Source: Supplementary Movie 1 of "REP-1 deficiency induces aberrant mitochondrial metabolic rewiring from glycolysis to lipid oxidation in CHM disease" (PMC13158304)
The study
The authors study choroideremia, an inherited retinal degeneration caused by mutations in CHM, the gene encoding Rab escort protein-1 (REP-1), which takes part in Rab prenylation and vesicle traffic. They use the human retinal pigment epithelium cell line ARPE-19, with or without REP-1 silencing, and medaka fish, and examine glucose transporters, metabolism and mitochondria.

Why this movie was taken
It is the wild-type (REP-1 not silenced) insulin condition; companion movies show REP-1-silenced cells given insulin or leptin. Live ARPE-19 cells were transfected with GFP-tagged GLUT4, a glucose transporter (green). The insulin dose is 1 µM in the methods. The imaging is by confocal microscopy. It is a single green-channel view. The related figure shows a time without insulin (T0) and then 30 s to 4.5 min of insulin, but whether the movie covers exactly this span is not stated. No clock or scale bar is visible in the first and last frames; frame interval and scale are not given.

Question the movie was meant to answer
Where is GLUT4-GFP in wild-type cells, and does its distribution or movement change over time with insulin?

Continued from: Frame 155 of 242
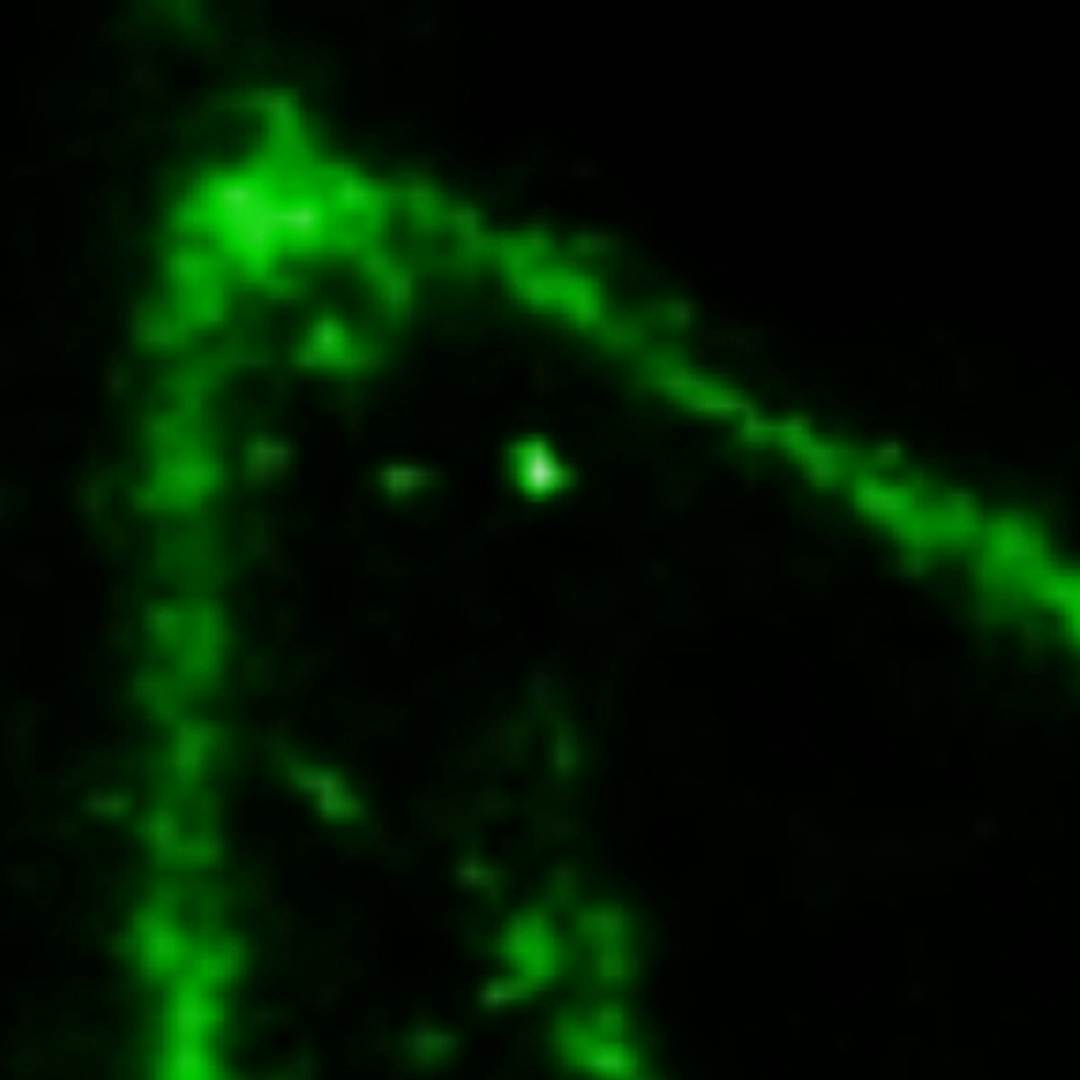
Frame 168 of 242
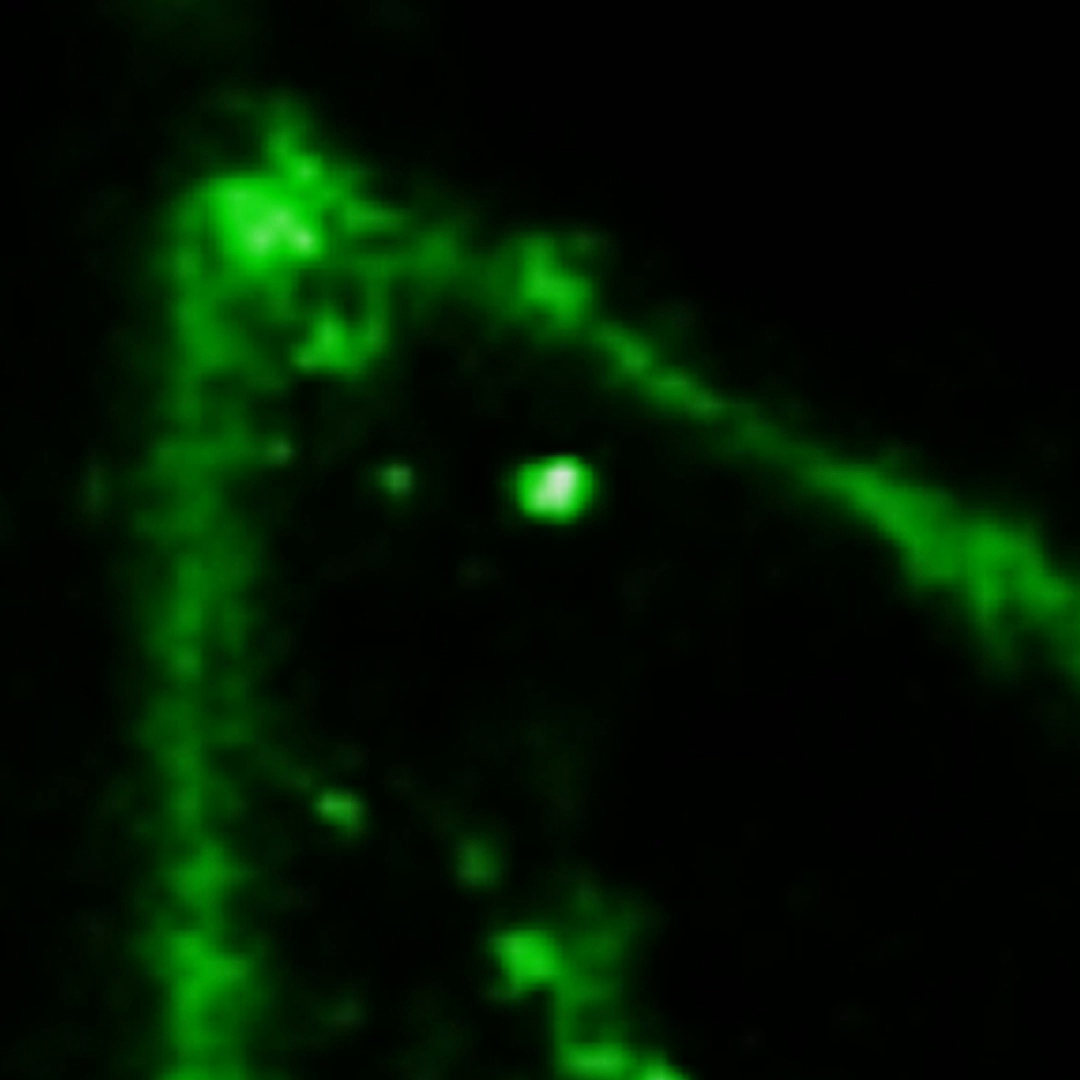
The GLUT4-GFP compartment that had been travelling away from the corner now stalls and swells. It first narrows, then rounds up and ends broader, brighter and oval, with only a slight shift deeper into the cell. Homotypic fusion with carriers arriving from above or below could enlarge it, but none is seen joining, so rotation or rising into focus is equally possible. The stationary bead nearly disappears, then returns in the same place, so it probably left focus briefly and was not absorbed.

At the corner, the arc around the inner punctum breaks up and re-forms as thin arms, while the punctum grows into a lobed body linked to the compacting mass. Such persistence favours a membrane fold or clustered endosomes over a passing vesicle.

The contact border becomes more diffuse and now lies about a twentieth of the view inside its original line, and the free edge has shifted inward less. The inner punctum and bead have not moved with them, so the outline is retracting or being cut at a different level. The middle of the free edge has lost most of its earlier gain, while the corner keeps its own.

The rod beside the contact border shortens to a bead, and the store's outer lobe fades, without visible delivery.

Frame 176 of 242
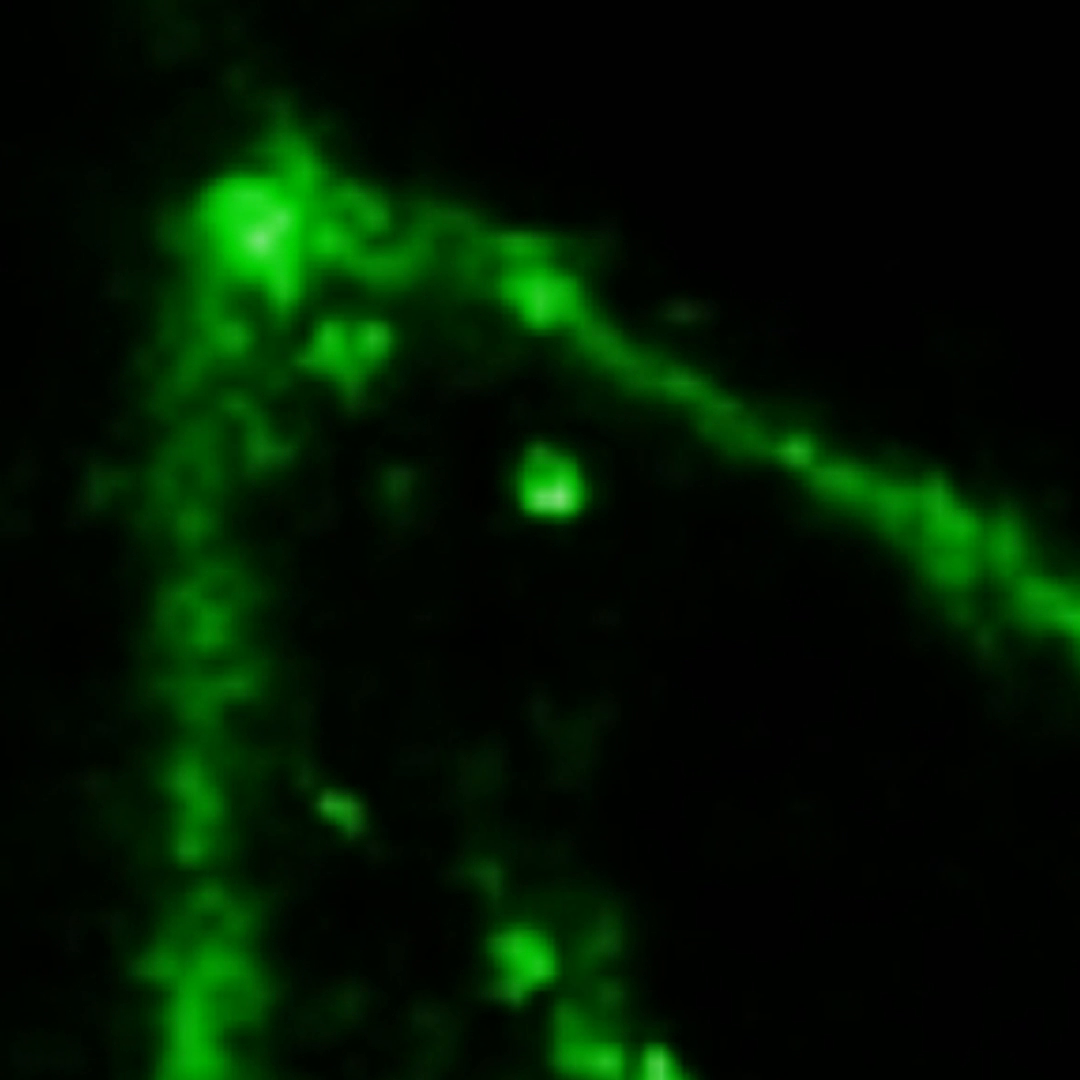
The lobed GLUT4-GFP body just inside the corner now stands apart from the surface. In one step, the thin arms that joined it to the corner mass disappear, and it becomes a compact, three-pointed cluster with a dark gap around it, while the mass sends a short spike toward it. Scission of an inward membrane fold, or endosomes detaching after clustering beneath the surface, would do this. That weakens my reading of a persistent fold and fits retrieval at least as well as delivery, but a link may remain out of focus.

The large compartment hardly moves yet reshapes, its brightest part shifting to the side away from the free edge and a dimmer bump appearing opposite, as a rotating or re-extending endosome would. It also dims somewhat, so its earlier swelling was probably orientation or focus rather than lasting growth. The stationary bead fades in place again.

Transporter beside the corner forms loops and the contact border becomes more beaded, with a curled strand along its inner side. The free edge looks more continuous, without clear net gain.

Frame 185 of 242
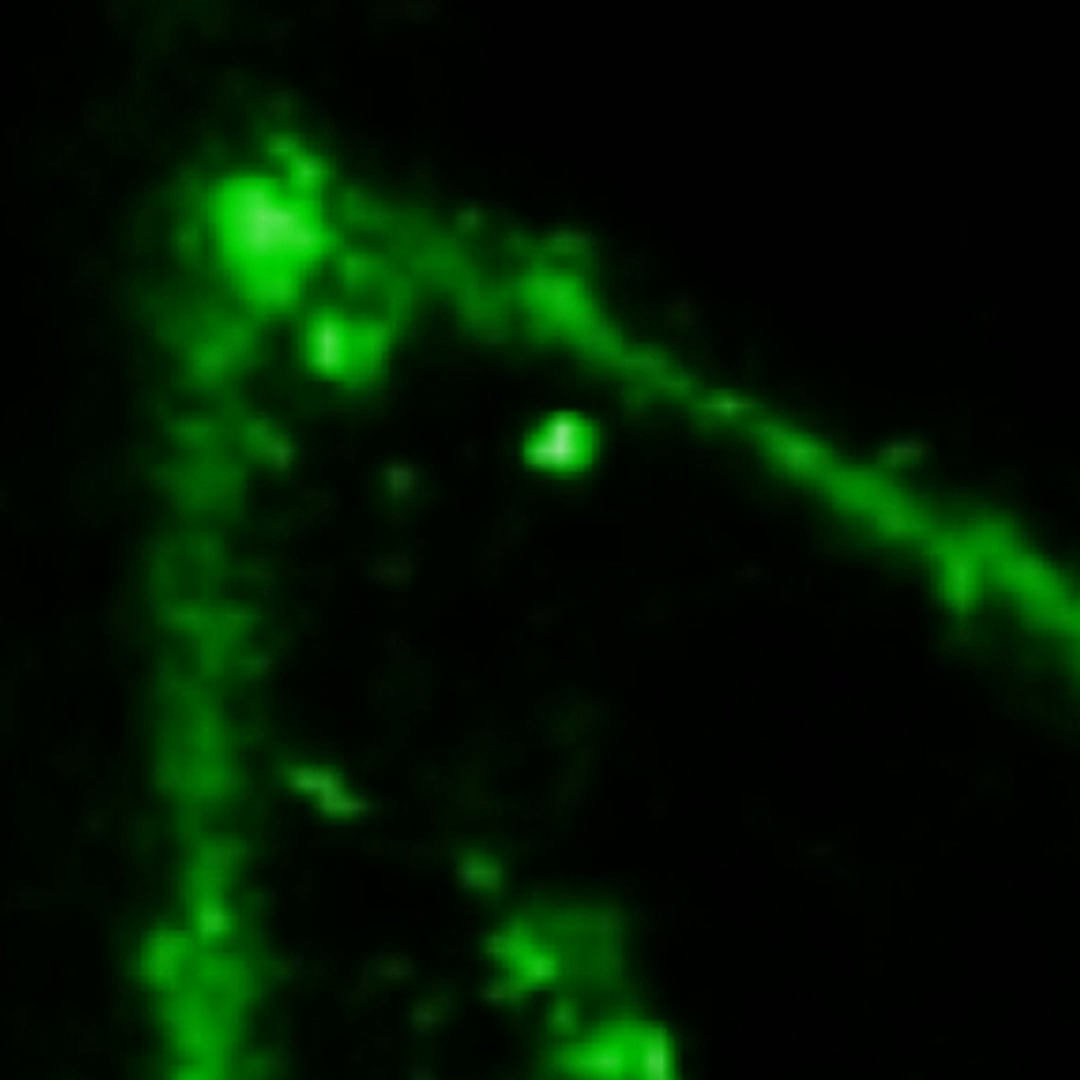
The large GLUT4-GFP compartment reverses again and moves back toward the free edge in two short steps, changing from round to pointed and then to a tilted oval. Competing kinesin and dynein could drive this to-and-fro motion. A dark gap still separates it from the edge, so this is approach without docking or fusion. The stationary bead stays faintly in place.

Inside the corner, the three-pointed cluster packs into one oblong body, then brightens on the side facing the contact border as a faint arm links it to the corner mesh. That weakens my scission reading: the cluster may have remained connected through membrane out of focus, or endosomes may be tethering to the surface again. Overlap could also mimic a link.

Beside the contact border, the bead re-extends into a bent strand, as a flexible tubule would. The store's dim outer lobe returns, so its fading was not export. The free edge gains a small inward spur but no clear net transporter.

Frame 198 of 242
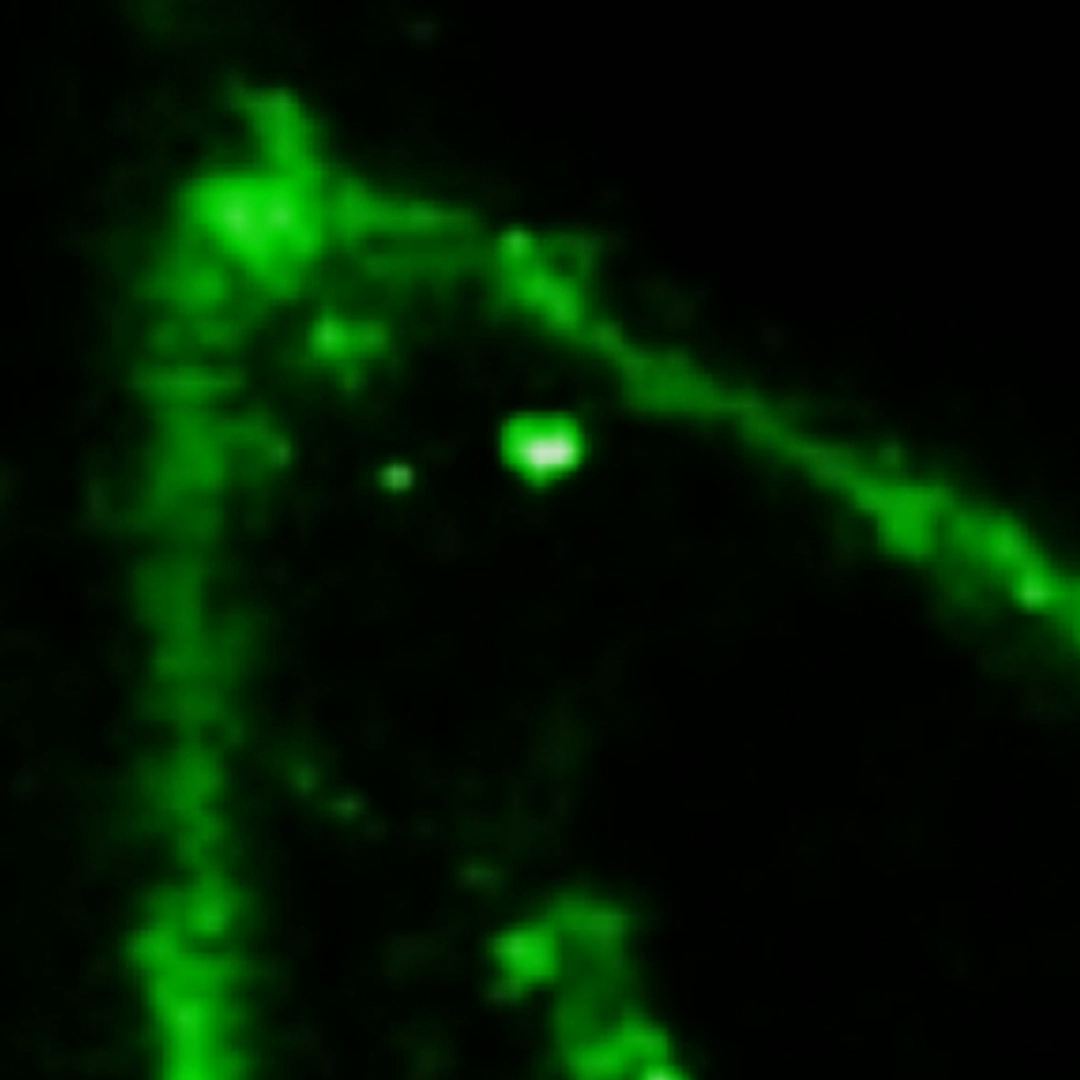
The inner GLUT4-GFP cluster near the corner loses much of its signal and its apparent connection to the surface. A rounded lobe first appears between it and the corner mass, then disappears, and the cluster shrinks to a dim, three-pointed remnant. Its transporter could have passed into the corner membrane, dispersed as small carriers or left focus. The large compartment and the stationary bead brighten as it fades, so a simple uniform focus loss is less likely, but no fusion is seen.

The large compartment hovers and broadens without docking, so its earlier approach to the free edge did not lead to delivery. The bead fades and then sharpens in the same place, still separate.

The corner mass extends a longer outward spike, probably a small membrane protrusion, while neighbouring mesh resolves into thin parallel strands, perhaps folds. The strand beside the contact border fades to two dots, and the store's outer lobe forms an arch. The far free edge and the contact border brighten modestly, and the contact border eases slightly back outward; delivery is possible, but a small change of focal level would move and brighten it in the same way.

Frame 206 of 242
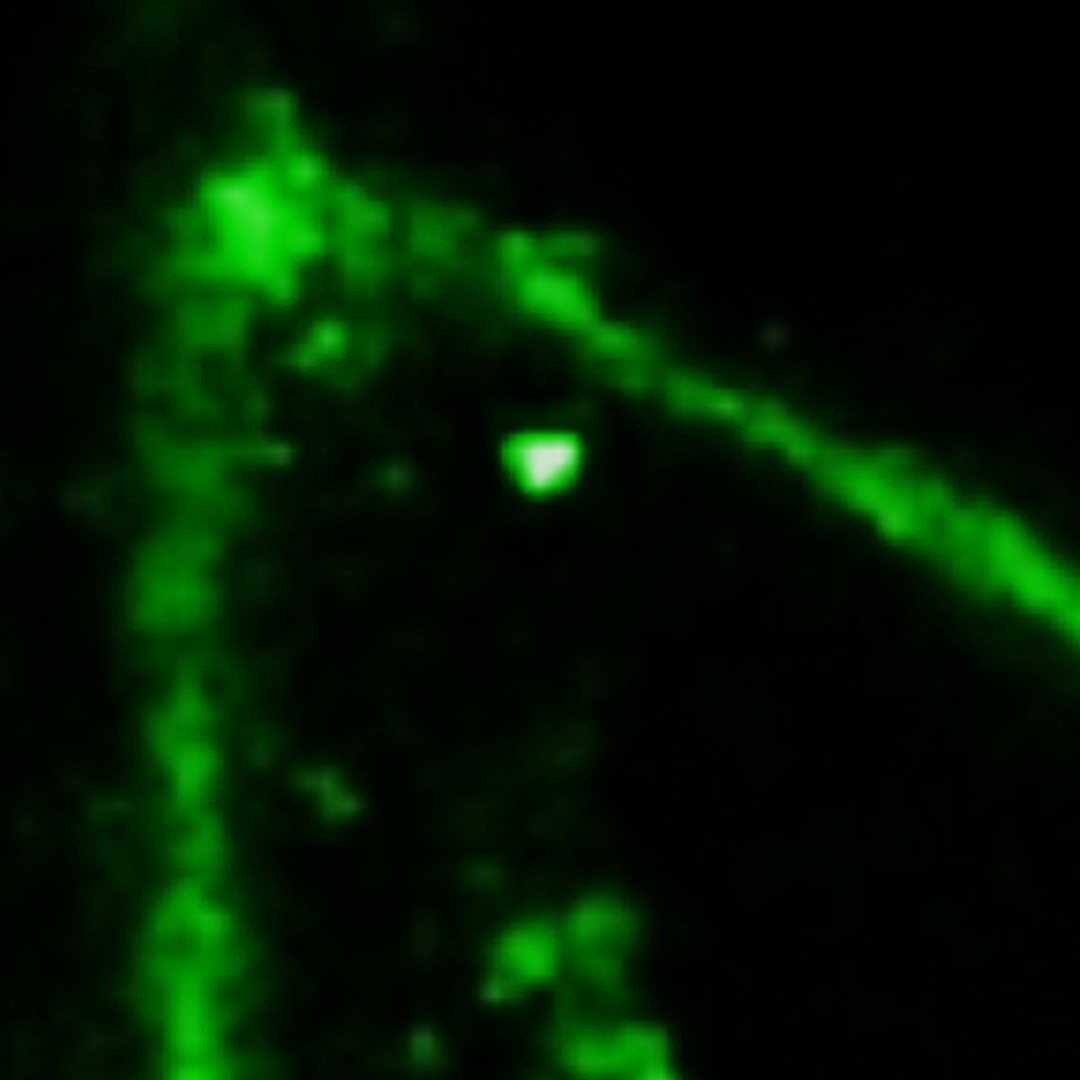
The large GLUT4-GFP compartment stays parked short of the free edge and tightens into a wedge with a broader bright core, settling slightly deeper. Packing, rotation or better focus would do this, and it still has not docked. The stationary bead fades in place again, with no link visible.

The inner cluster near the corner has not been used up: its remnant becomes a small spot with a short tail and a faint partial ring on the side away from the contact border. That weakens my suggestion that its transporter had passed into the corner membrane; an endosome turning through focus fits better. Beside it, the curled strand on the contact border straightens into a thin inward spike tipped by a dot, perhaps a tubule or membrane fold.

The parallel strands beside the corner break into patches, while the far free edge becomes smoother and stays brighter than before. That local gain could be delivery, lateral spread or tilting. The two dots beside the contact border rejoin as a bent strand, and the store's arch separates into lobes, without visible export.

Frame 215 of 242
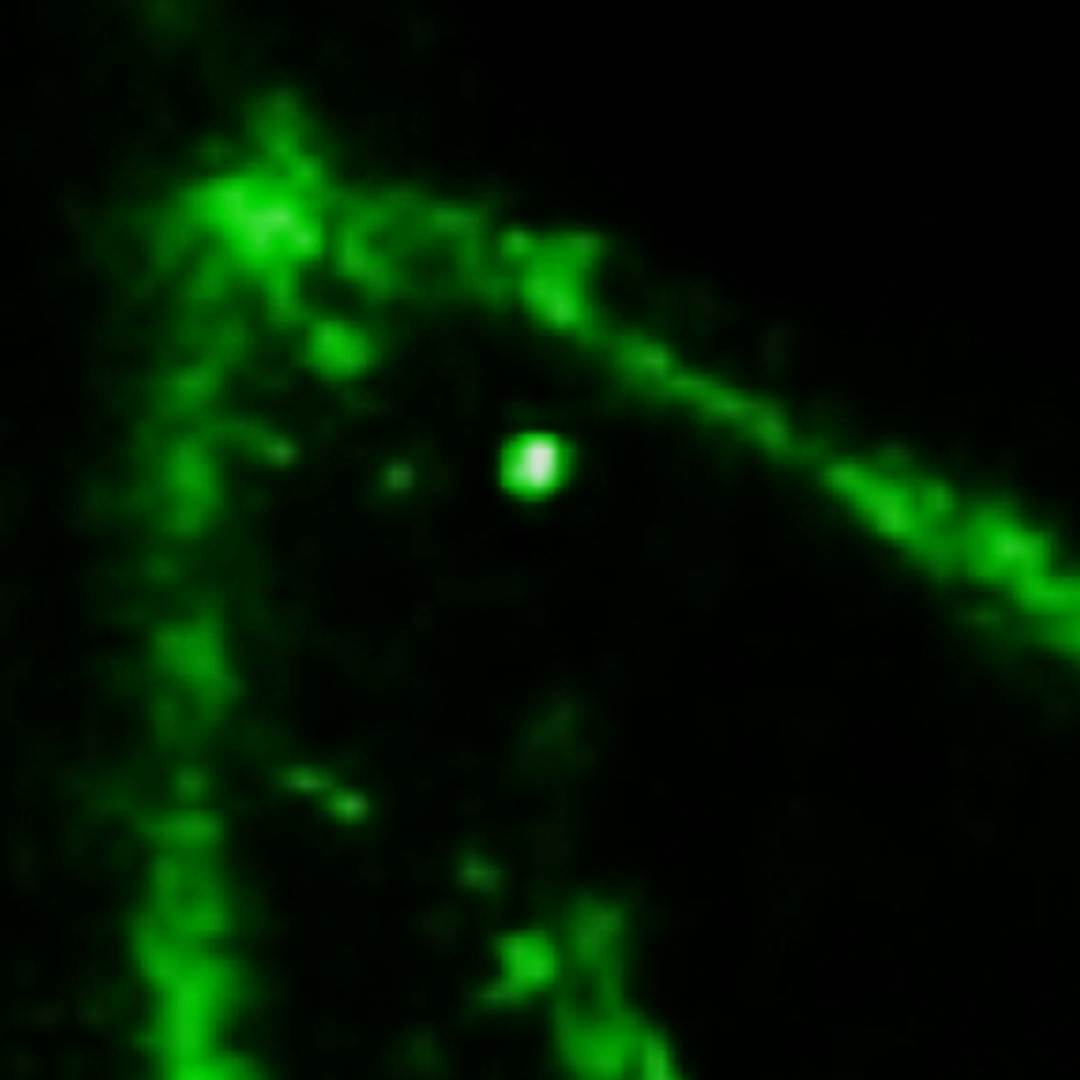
The inner GLUT4-GFP cluster near the corner regains its signal and rounds up. Its dim remnant first returns as a three-lobed body, then packs into one smooth compartment as the corner mass sends a thin arm toward it. Recovery in the same place further weakens the idea that its transporter had been delivered to the surface; an endosome turning back into focus, or refilled by retrieved membrane, fits better. The arm could be a tether or neck, but overlap could mimic one.

The large compartment briefly grows small knobs, then becomes a smooth oval, still parked without docking. The stationary bead sharpens in place, still separate. The dot-tipped spike on the contact border persists and curves, favouring a real tubule or fold over focal flicker.

Transporter beside the corner opens into loops and the middle free edge stays thin. The far part turns patchy but keeps its extra signal, so its brightening is more than a passing flicker, though no fusion shows how the transporter got there. The contact border also breaks into patches.

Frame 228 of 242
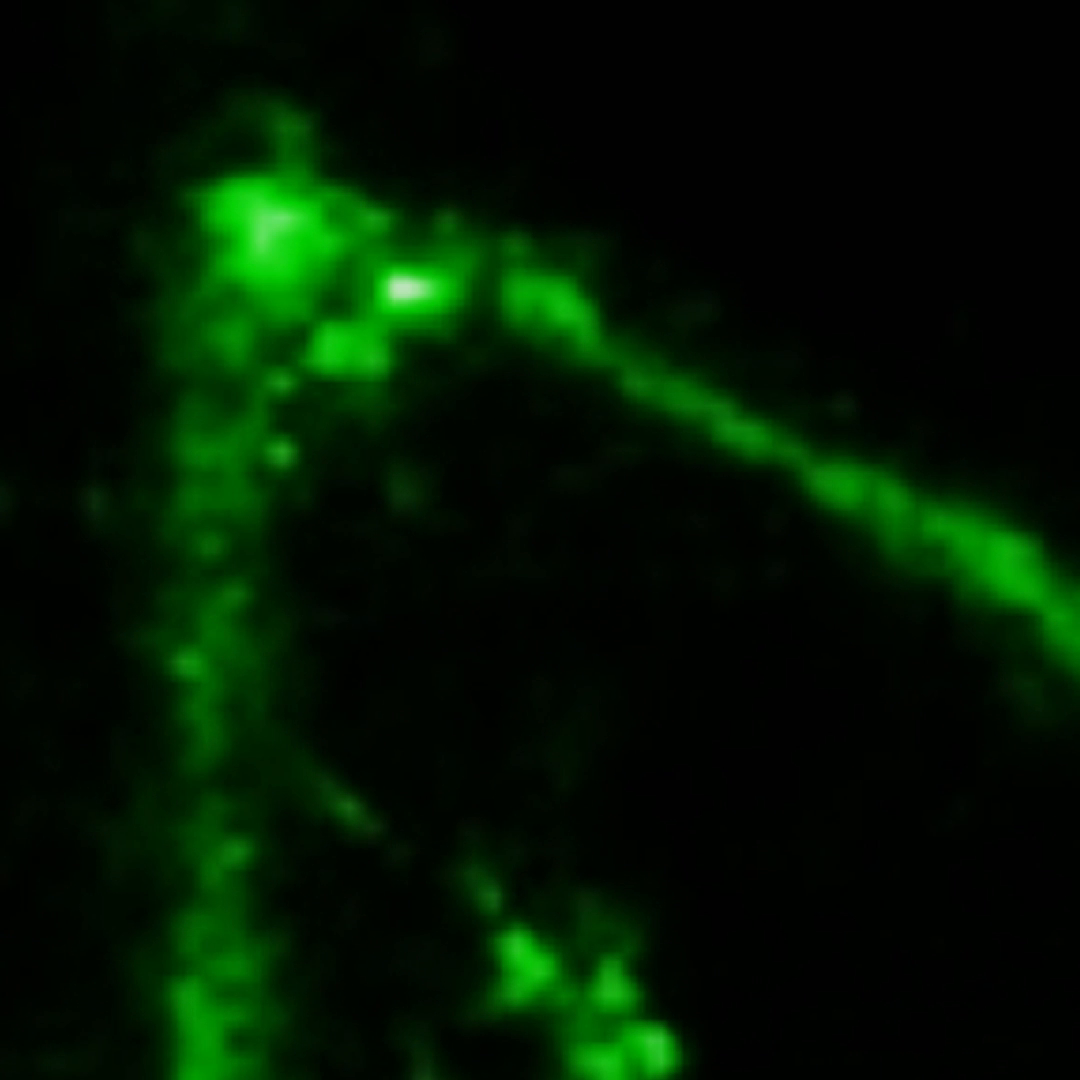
The large GLUT4-GFP compartment resumes transport and, for the first time, reaches the membrane region at the corner. Over several steps in one direction it crosses the dark gap below the free edge and ends within the surface mesh, between the corner mass and the free edge. So its long parking was a pause, not an end state. Such a sustained run suits motors re-engaging on a track. It remains compact and intensely bright, whereas full fusion should spread its transporter into the border, so this is arrival, perhaps tethering, rather than shown delivery. It could also lie above or below the membrane.

The inner cluster broadens and reaches toward it until the two nearly touch, as tethering endosomes might, though overlap could mimic contact. The mesh around the arriving compartment fades, leaving a gap in the free edge, so the surface there shows no net gain. The far free edge begins to lose its extra signal, and the contact border moves inward again while its lower part dims, so the outline is retracting further or the focal level is changing.

The stationary bead stays behind and dims. The contact-border spike loses its stalk but keeps its dot, and the bent strand straightens and thins.

